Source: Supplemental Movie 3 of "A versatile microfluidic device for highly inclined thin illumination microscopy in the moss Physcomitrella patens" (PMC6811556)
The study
The authors grow moss tissue in shallow PDMS microchannels on glass and test whether the device suits high-resolution live imaging, changing the liquid during imaging, and long-term culture.

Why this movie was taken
Plant cells form irregular connected clusters that could obstruct flow, so liquid exchange was tested with a fluorescent dye. Protonema cells (tip-growing filaments) expressing GFP-tubulin grow in a channel; the paper chose the 15 µm deep device for such experiments. A syringe pump withdraws liquid at 10 µL/min from one end while medium with or without 0.5 µM AlexaFluor 488 is supplied at the other. Grey signal can come from GFP-tubulin in the cells or from the dye. Left panel: introducing dye; right panel: washout. The panel not in use is black in the first and last frames. The yellow circle marks a supporting pillar of the device. Epifluorescence, 10× lens, single focal plane, every 3 s. The clock (min:sec) reads 00:00 in the first frame and 04:57 in the last; it probably restarts for the washout. Scale bar 100 µm.

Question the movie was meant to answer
How does fluorescence in the channel change, and how quickly, when dye is supplied and when it is washed with medium, with cells present?

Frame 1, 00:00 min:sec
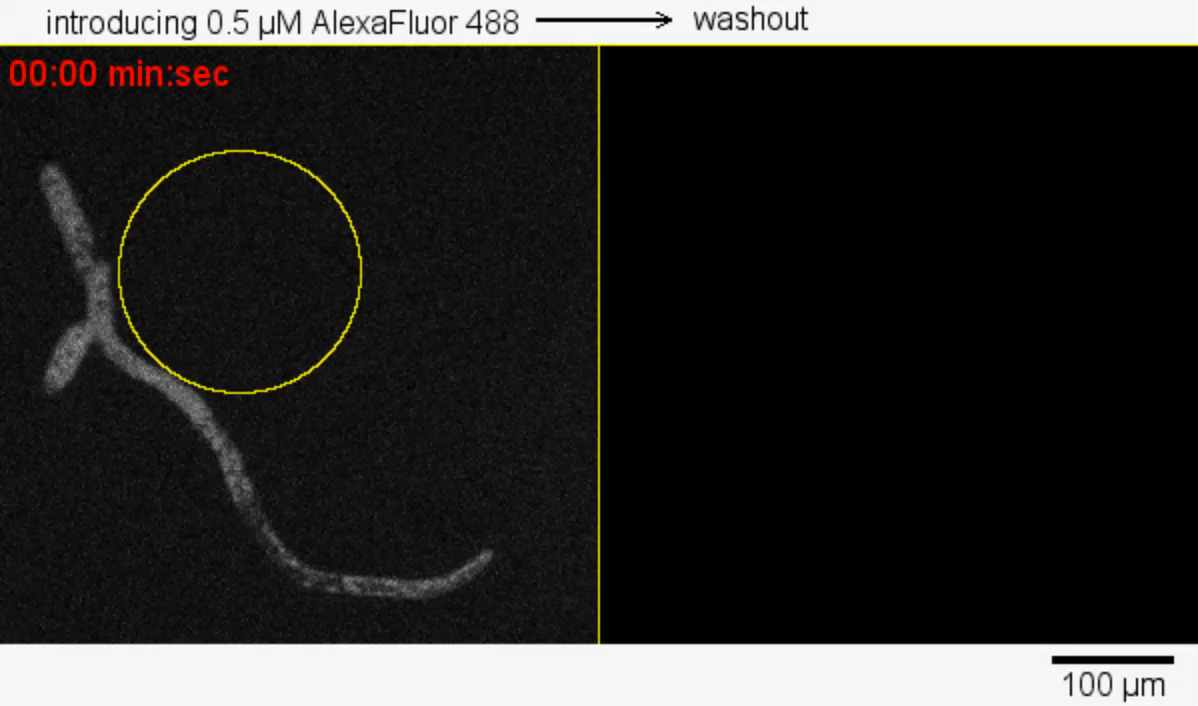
A branched moss protonema lies in a shallow, liquid-filled channel and bends along the edge of a PDMS pillar. Protonemata are chains of walled cells that normally lengthen at the apical cell, where vesicles deliver new membrane and wall material to the tip, and microtubules help steer that growth. The slender, curved end is probably such an apical region: a narrow dark gap, possibly a cross wall, sets off a terminal cell about 120 µm long. The short, broad arms at the other end look like side branches or older cells.

The experiment probes the cells' surroundings rather than their growth: can fresh medium reach them? The arms and the stretch against the pillar are about 20 µm wide, more than a 15 µm channel is deep, so they are probably flattened between floor and roof and could act as a partial dam; the slender end, roughly 10-15 µm wide, may leave liquid above or below. AlexaFluor 488 hydrazides pass through plant cell walls but not plasma membranes (PMC8211606), so the dye should mainly report the external liquid. The solid pillar should exclude it.

At 00:00 the channel appears essentially dye-free: the medium is as dark as the pillar interior, and only the filament stands out. Its signal is therefore best attributed to GFP-tubulin, perhaps with some autofluorescence. The slender cells already show bright margins around a darker core, probably cytoplasm around a vacuole; individual microtubules are unresolved at 10×. Washout has not begun.

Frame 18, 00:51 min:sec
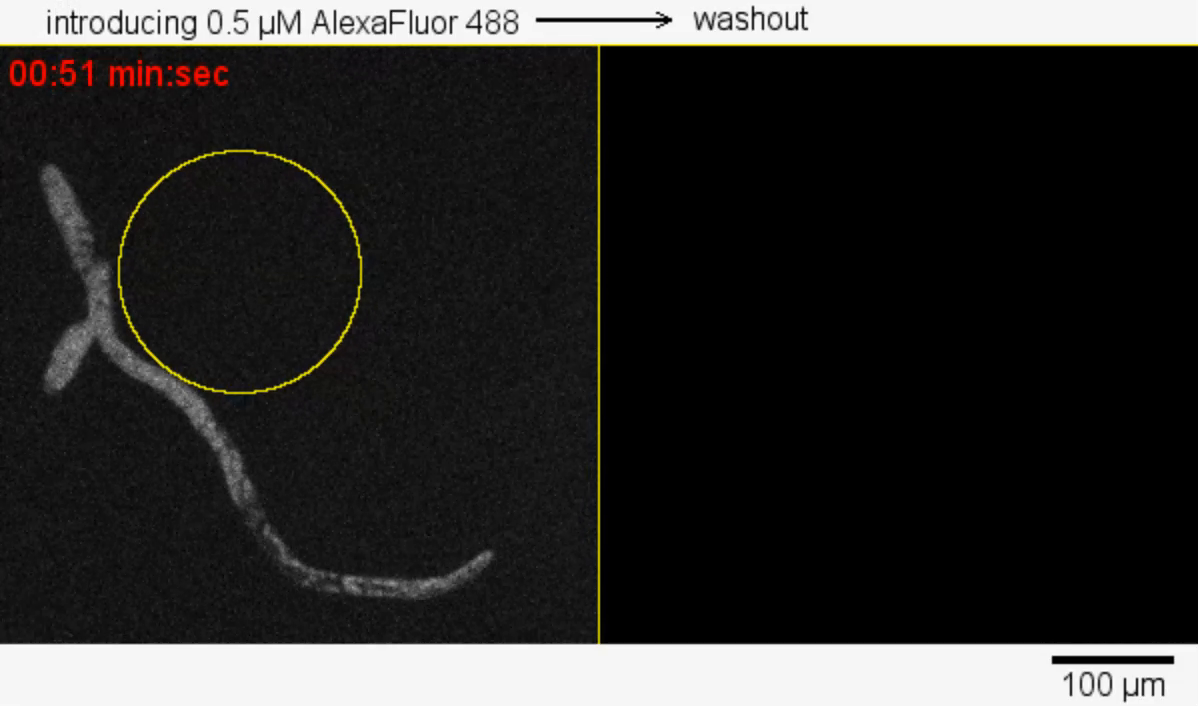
The dye has not detectably reached this stretch of channel after 51 s: the medium around the moss is still as dark as the pillar interior, with no front or gradient on either side of the filament. If the pump ran at its set rate from 00:00, about 8.5 µL would have been withdrawn, so the lag probably reflects dye-free liquid upstream being cleared, or flow building slowly in compliant PDMS and tubing. It does not yet show that the cells obstruct exchange.

The cells' signal stays roughly steady while the medium stays dark, which strengthens its attribution to the cells themselves, with little obvious bleaching. The filament also holds its position and bend against the pillar, so it is probably wedged in the shallow channel, or the flow is gentle. The stationary tip says little about growth: protonemal tips typically advance micrometres to tens of micrometres per hour, under a micrometre in this interval.

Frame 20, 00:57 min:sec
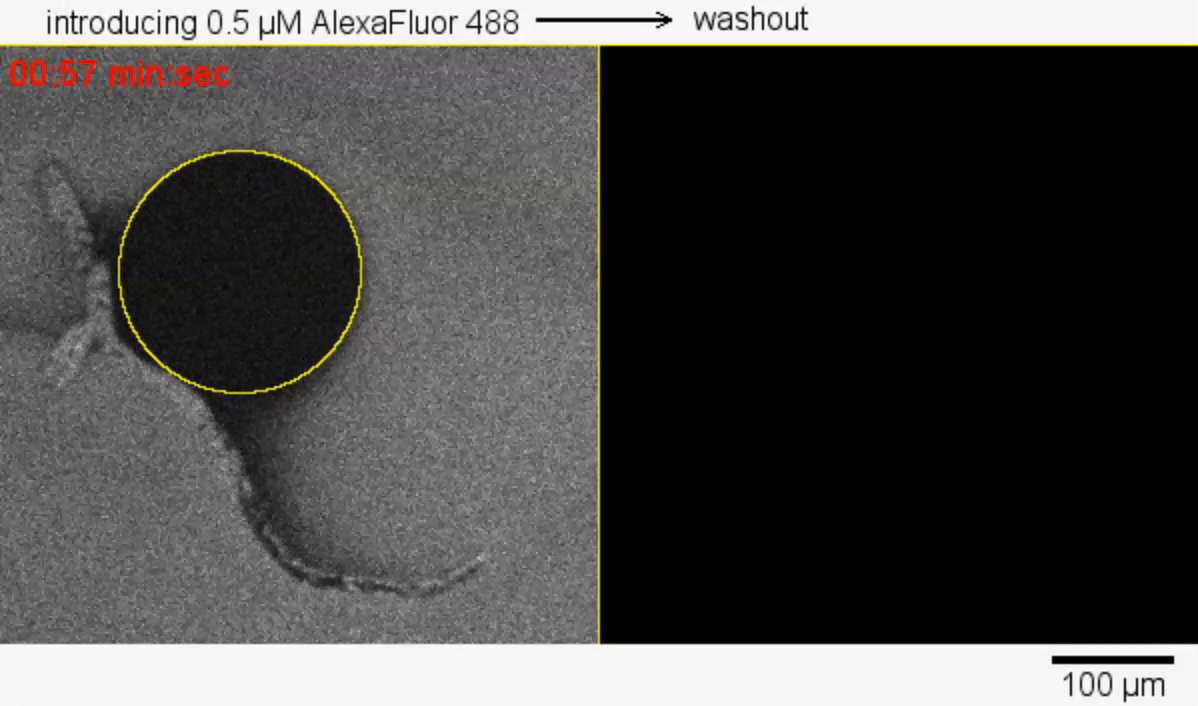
Flow has now carried the dye to the moss. The surrounding medium brightens faintly at 00:54, to about a tenth of its eventual level, then strongly almost everywhere by 00:57. Diffusion alone would need minutes to cross this roughly 500 µm field, so bulk flow must dominate locally; the earlier lag was probably upstream delivery, although when the dye was switched on is unknown.

The filament does shape the exchange locally. The pocket between its concave side and the pillar remains dark, as does a smaller one beside the upper arm, probably because the cells and pillar together shelter nearly stagnant liquid that flow bypasses. A thin dark streak trailing from the branched end may be slow, dye-poor liquid where streams rejoin. Together with the later filling of the liquid behind the pillar and branches at 00:54, it suggests flow from the slender tip toward the branched end. Small dyes typically diffuse 50 µm in a few seconds, so these pockets could fill soon.

The cells lose contrast because the medium now matches or exceeds their GFP-tubulin signal. Parts of the slender region look darker than the medium, consistent with intact cells displacing dye without rapidly taking it up. The filament stays in place, favouring wedging or anchorage.

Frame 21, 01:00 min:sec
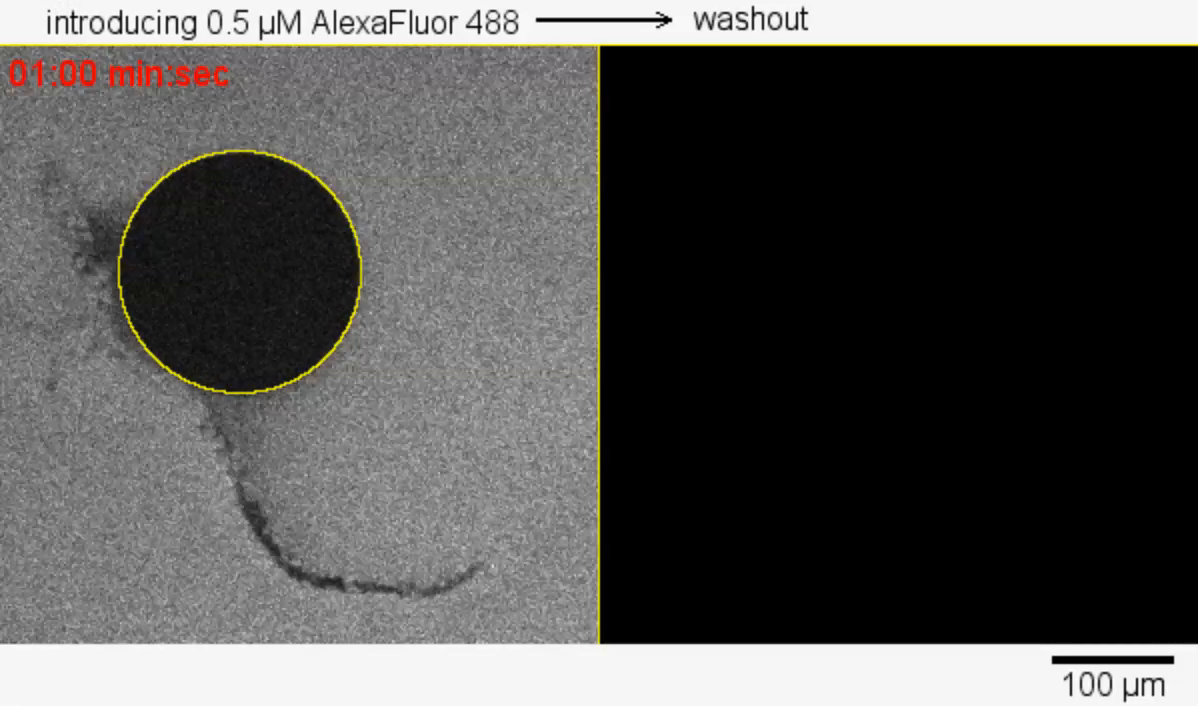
Dye is now invading the sheltered liquid, so the moss delays exchange locally by only seconds. The open medium has reached about four-fifths of its eventual level. The pocket on the filament's concave side has gone from dark to roughly two-thirds of the surrounding level in its deepest corner and closer to ambient farther out, leaving a faint wedge where the filament meets the pillar. A small dye molecule typically diffuses about 50 µm in 3 s, so diffusion probably did much of this, helped by slow flow through gaps. The pocket beside the upper arm lags further, at little more than a third of ambient, suggesting a tighter enclosure. The streak trailing from the branches has largely vanished, as expected for temporarily dye-poor liquid.

The slender filament now stands out as a dark line that persists while nearby liquid fills, so it is better explained by walled cells displacing dye than by stagnant medium. The broader arms nearly match the medium, perhaps because their GFP-tubulin or dye above and below offsets the displaced volume. Dye entry into cells is not evident, though weak uptake would be hard to see.

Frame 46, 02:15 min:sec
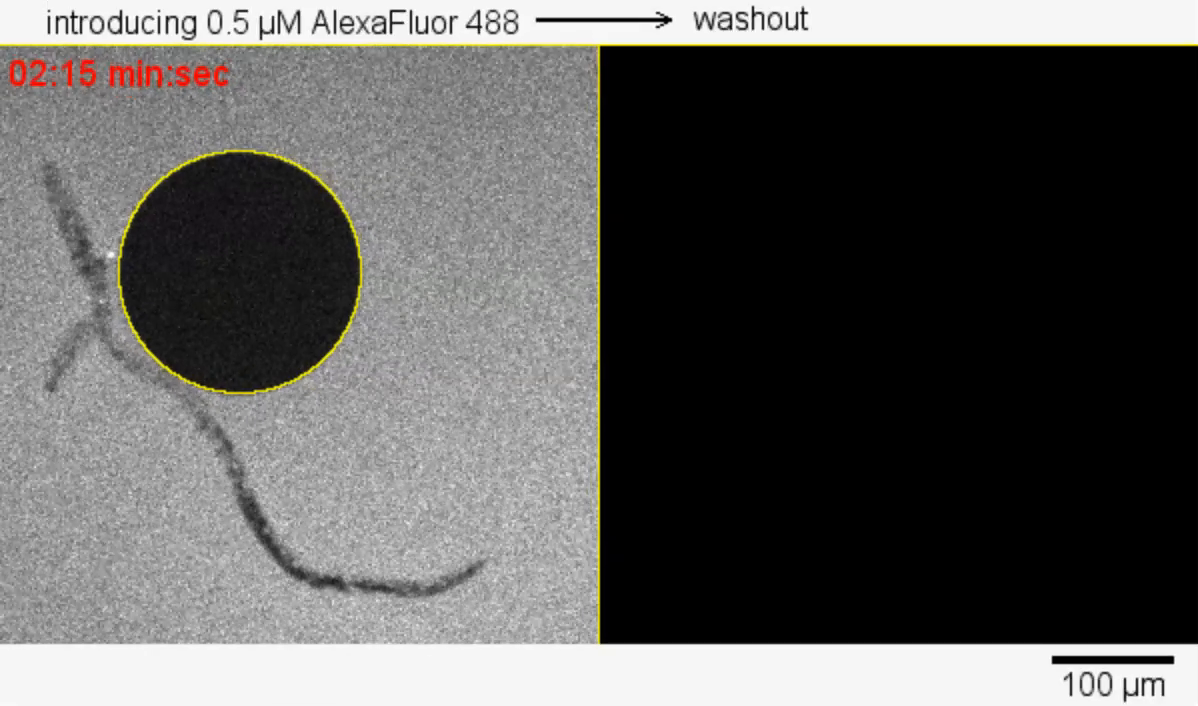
Liquid exchange in the open medium around the moss is nearly complete by 01:12, about 18 s after dye first appeared here. The pocket on the filament's concave side has caught up by then, while the tighter pocket beside the upper arm is only about four-fifths full and takes until roughly 01:24 to pass nine-tenths. The medium then holds near a plateau through 02:15. The filament therefore delayed exchange without isolating any visible liquid, so dye must have entered through gaps around the cells, by diffusion, slow flow or both.

The whole protonema, including the broad arms, now stands out as a dark silhouette. The arms' earlier match to the medium was thus a passing balance: the dye has since outshone their GFP-tubulin. The cells stay dark for over a minute in dye, which fits intact plasma membranes excluding it, though slight uptake or dye within the thin walls would be missed. The darkest stretch probably displaces more of the channel depth or carries less GFP.

A bright speck lodges between the upper arm and pillar at 01:27, and others follow on the branched stem, perhaps dye aggregates or particles. The filament stays put, with no detectable growth.

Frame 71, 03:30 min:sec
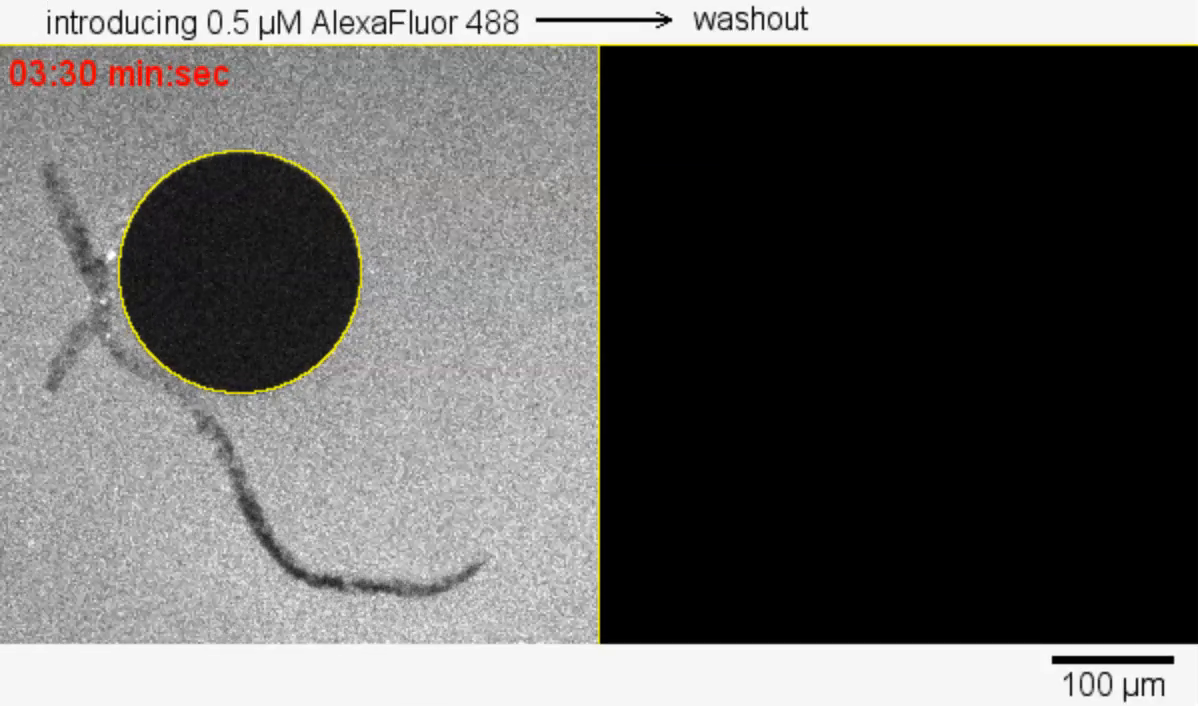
The moss now sits in a steady dye bath. From 02:15 to 03:30 no new front or dark pocket forms. The medium brightens by about a tenth, but the dye-free pillar interior brightens in the same proportion, so lamp or exposure drift explains this better than more dye arriving. Continued flow probably helps hold the plateau by replacing any bleached dye, although a filled, stagnant channel could look similar.

The protonemal cells remain dark about two and a half minutes after dye arrived, with no visible progressive filling. This strengthens the case for intact plasma membranes keeping the dye out, though a slow leak or endocytic uptake too weak to see beneath the out-of-focus dye remains possible.

More bright specks appear where the branched end meets the pillar, but others appear and stay fixed in open channel far from any cell. They are therefore probably particles or dye aggregates sticking to channel surfaces as well as to the moss, and they do not by themselves show liquid being strained through the gap. The filament keeps its position and shape, showing no detectable growth or displacement by flow.

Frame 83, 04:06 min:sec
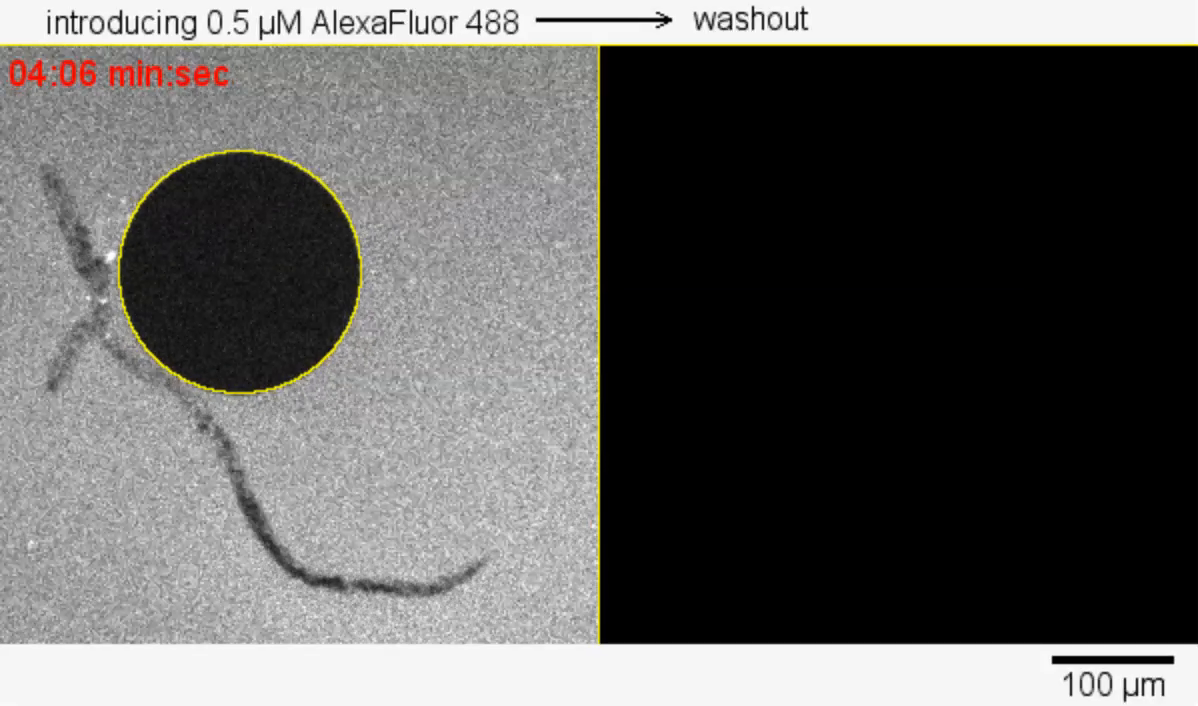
The moss remains in a steady dye bath, and washout has not begun. From 03:30 to 04:06 the medium holds its plateau, with no front, gradient or reopened dark pocket. It dips by a few per cent at 04:03 and 04:06, a flicker like others during this bath and too abrupt and uniform to be dye-free medium arriving.

The protonemal cells still exclude the dye just over three minutes after it arrived, so any leak through their plasma membranes must be slow. A narrow pale break persists across the dark slender filament. It lies where the terminal cell's base was brightest before dye arrived, beside the narrow gap that may be a cross wall. It is therefore probably a cap of GFP-tubulin-rich cytoplasm at the base of that cell, offsetting the dye displaced there, rather than the junction itself or dye in its wall.

Bright specks remain lodged where the branched end meets the pillar, with little clear further build-up. The filament's unchanged tip and bend show no detectable growth or displacement.

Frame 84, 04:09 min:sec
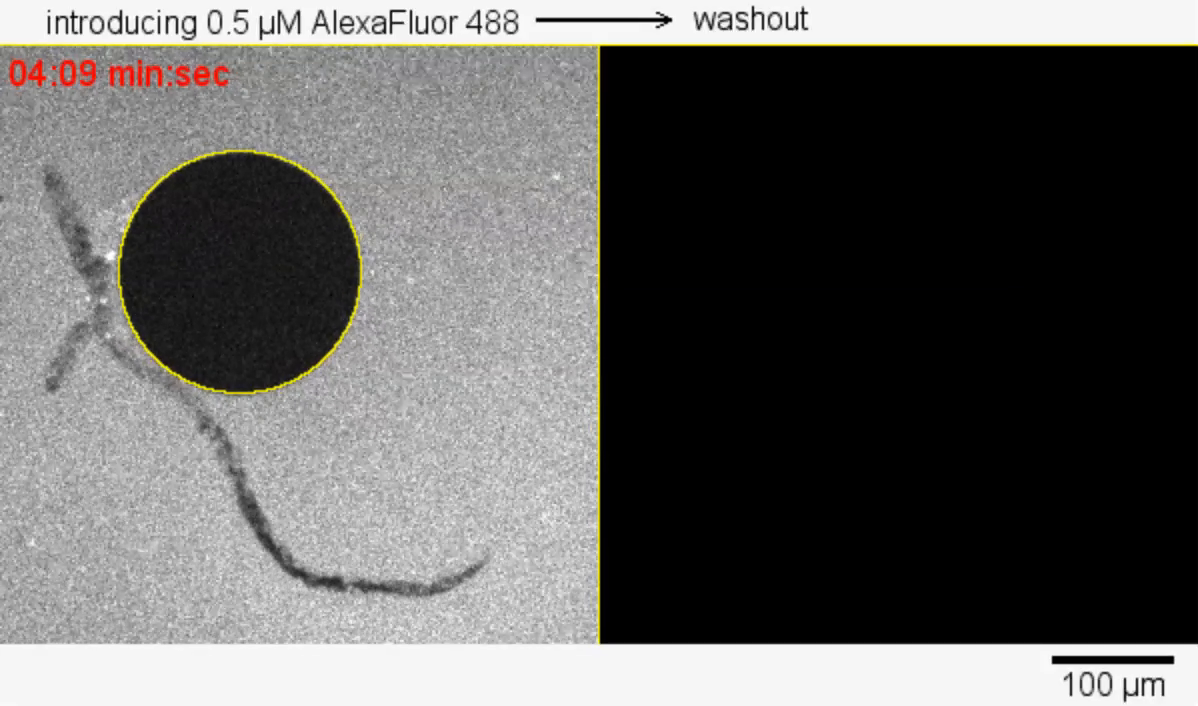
The moss stays in a steady dye bath, with no sign that dye-free medium has arrived. Over these 3 s the surrounding liquid recovers from its brief dip to its plateau, everywhere at once and with no front or reopened dark pocket. Lamp or camera fluctuation explains this better than any change in the dye around the cells.

The protonemal cells remain dark against the dye, and the pale break in the slender filament keeps its place, as a feature belonging to the cell's own layout would. An interval this short adds little to the evidence for membrane exclusion. The tip and bend also hold their positions, but tip growth at typical rates would be far too small to resolve here.

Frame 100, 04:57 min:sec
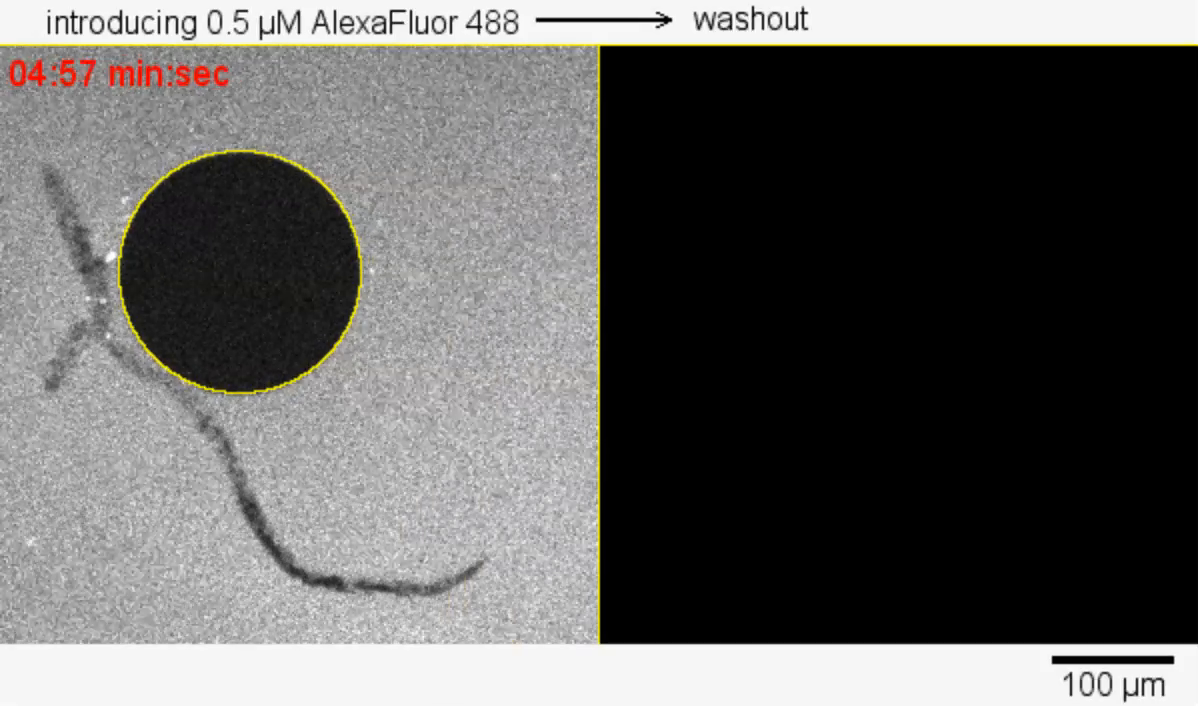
The moss has stayed in its dye bath at plateau through 04:57, and nothing in the surrounding medium suggests that washout has reached it. Local exchange took about 18 s in the open medium and about 30 s in the tightest pocket, and the cells have now spent about four minutes in dye without visibly filling. Any bulk entry is therefore far slower than exchange of the liquid outside. Weak uptake would still be hidden: in the alga Chara, endocytosis carries a related AlexaFluor 488 marker into early endosomes within about 10 min (PMC8211606), an amount this view would miss.

The filament's tip, bend and pale break all hold their positions. The speck lodged between the upper arm and the pillar does not clearly grow over this interval, so particles are no longer obviously collecting there.

Washout should offer a sharper test of exclusion. If the dye stayed outside, the medium should darken and the cells should return to roughly their original GFP-tubulin signal. Dye left inside the cells or bound to their walls would instead keep them brighter than at the start.

